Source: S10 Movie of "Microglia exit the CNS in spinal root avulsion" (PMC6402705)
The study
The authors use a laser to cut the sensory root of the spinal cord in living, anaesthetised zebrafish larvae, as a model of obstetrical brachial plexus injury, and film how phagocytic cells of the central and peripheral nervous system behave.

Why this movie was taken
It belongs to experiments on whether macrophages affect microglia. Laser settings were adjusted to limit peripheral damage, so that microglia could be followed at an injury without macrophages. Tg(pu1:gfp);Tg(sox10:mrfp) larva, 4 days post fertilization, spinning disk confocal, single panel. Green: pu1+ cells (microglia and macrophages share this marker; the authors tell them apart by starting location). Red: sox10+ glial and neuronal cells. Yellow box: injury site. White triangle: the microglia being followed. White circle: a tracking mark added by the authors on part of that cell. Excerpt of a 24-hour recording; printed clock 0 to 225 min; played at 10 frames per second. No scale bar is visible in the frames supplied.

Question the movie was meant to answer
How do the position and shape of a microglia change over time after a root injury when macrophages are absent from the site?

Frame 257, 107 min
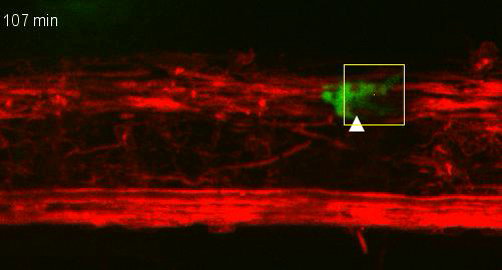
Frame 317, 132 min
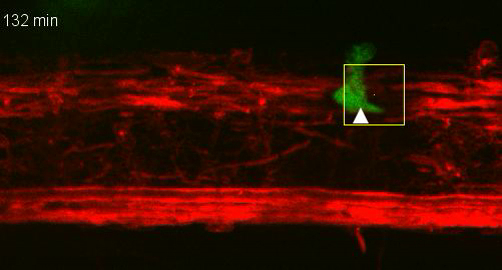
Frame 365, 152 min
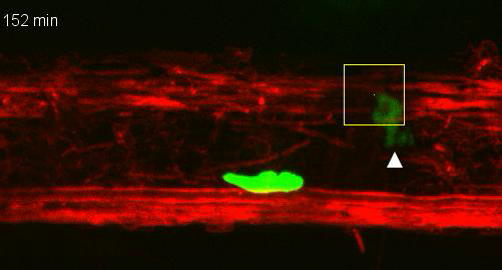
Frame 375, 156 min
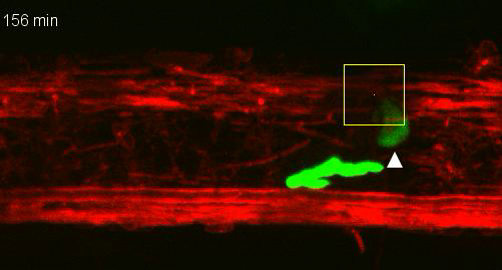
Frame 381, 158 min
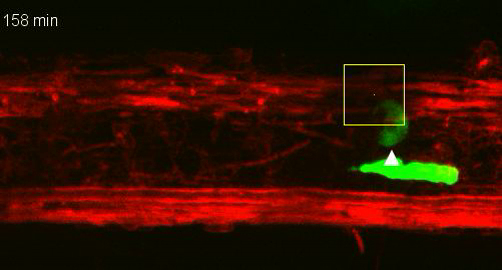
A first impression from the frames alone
Microglia carries a sox10+ inclusion out past the dorsal tract. A small rounded sox10+ spot sits in a GFP-poor space and moves with the cell body. It stays visible about 133-141 min, when nearly the whole cell lies beyond the fibres, so overlapping fibres cannot explain it there. Microglia are known to engulf neural debris. Inference: a debris-laden microglia briefly leaves the cord through the breach and comes back. The cord boundary is unlabelled, and displacement within the dorsal cord or meninges would look similar in projection.

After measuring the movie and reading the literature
Microglia carries swallowed debris past cord edge
In one larva, a spinal cord immune cell holding a speck of red nerve or glial debris briefly moves most of its body beyond the labelled fibres at a root injury and slides back, as the source paper already reports for such cells.

The question is whether a microglia at a spinal root wound carries swallowed debris beyond the cord and back. What cannot be tested comes first: the file is a projection, so enclosure, phagosome identity and the true cord boundary are inferred, and everything here is one cell in one larva.

The observation holds. A compact red spot rises with the GFP+ cell from the wound past the dorsal edge of the sox10+ tract. Over the fibres it is weak evidence, because the background is as bright. Beyond them it is clear: in 8 of 8 distinct images the spot is the brightest red point in the cell, 55-66 against at most 49 elsewhere in the cell and at most 17 outside it. More than half of the cell's GFP is beyond the tract in those images, peaking at 96%, and none remains by frame 349. A thin trailing process still lies over the tract, so the exit is not quite total.

Two measurements go against the first reader's wording. Once outside, the spot shifts about 25 pixels across a cell whose centre hardly moves, so it does not move rigidly with the body; and the GFP-poor space around it is clear in only some images. Rearrangement inside the cell explains this, but so could a particle at another depth. In S2, spots also overlie bright pu1+ cells in projection, so overlap alone does not prove engulfment. The spot cannot be followed after return.

The best explanation remains ordinary: microglial phagocytosis followed by a short excursion. The authors' sharper panel of the same moment shows red spots in the cell too, and one of three other movies opened, S3, shows ring-like inclusions beyond the edge and again on return. True exit is likely because the authors rotated stacks of other cells. What drives the exit and return is untested here.

It is already in the source paper. S17A displays this very excursion; the text states that on average two mRFP+ particles are carried out and that debris persists on re-entry; Fig 2F illustrates it. Another zebrafish paper already shows spinal microglia engulfing neurons and moving cargo away.

Two side notes. The S17A time stamps and the movie clock disagree about twofold, by eye-matched panels, so durations need caution. And the text says microglia without macrophages remained in the PNS, while this body returned and later sent out only a process.

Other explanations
1) Spot above or below the cell in depth: it shifts across the nearly still cell at 322-339, which this rival allows; but it rose with the cell and stays within its outline in 8 of 8 images. About 10%.
2) Red fibres seen through a GFP-poor vacuole: fits frames 278-315 about as well as debris; excluded at 322-339, where red outside the cell is at most 17 against spot 55-66.
3) Compression or colour-subsampling artefact: the codec does disturb red inside GFP, but the spot is the in-cell red maximum in 8 of 8 images and is in S17A. About 3%. Bright passing pu1+ cells show no red-dominant spot (red minus green at most 14) but are GFP-saturated, a weak control.
4) Autofluorescence or quenched GFP: no spectral control; small.
5) Cell stays in the dorsal cord, roof or meninges, where sox10 label is absent: about 25%. The authors' dashed line follows the red edge, so it is not independent evidence.

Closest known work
PMC6402705 (opened; source): same phenomenon and the same excursion shown; debris carriage stated and plotted. Left as new: only that this unannotated spot belongs to this cell's excursion. PMC4553390 (opened, passages): zebrafish spinal microglia engulf ablated neurons and carry AnnexinV-labelled cargo away from the ablation site; no exit from the cord in the passages read. PMC4181976 (not opened, abstract opening): oligodendrocyte precursors extend processes out of the motor exit point and retract; different cell, no debris. PMC10562931 (not opened, abstract opening): review of glia at CNS-PNS transition zones.

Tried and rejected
Automatic red-minus-green maximum over the whole cell: picked fibres in many early frames and stopped with an error after frame 325. Local refinement failed at 332 and 339 and was contaminated by the box line at 341; a check replaces it for 322-339. A second detector was swamped by the yellow box line. The same cell's later process as a no-inclusion control was also contaminated by the box or circle overlay and is unusable. Bright pu1+ cells as a codec control are saturated. In S2, red or yellow spots also overlie bright pu1+ cells in projection, so a spot on a cell is not by itself proof of engulfment. Following the inclusion after return: undecidable. Red channel alone over the tract: unreliable, codec blocks. Four literature searches found no independent report of debris-carrying exit.

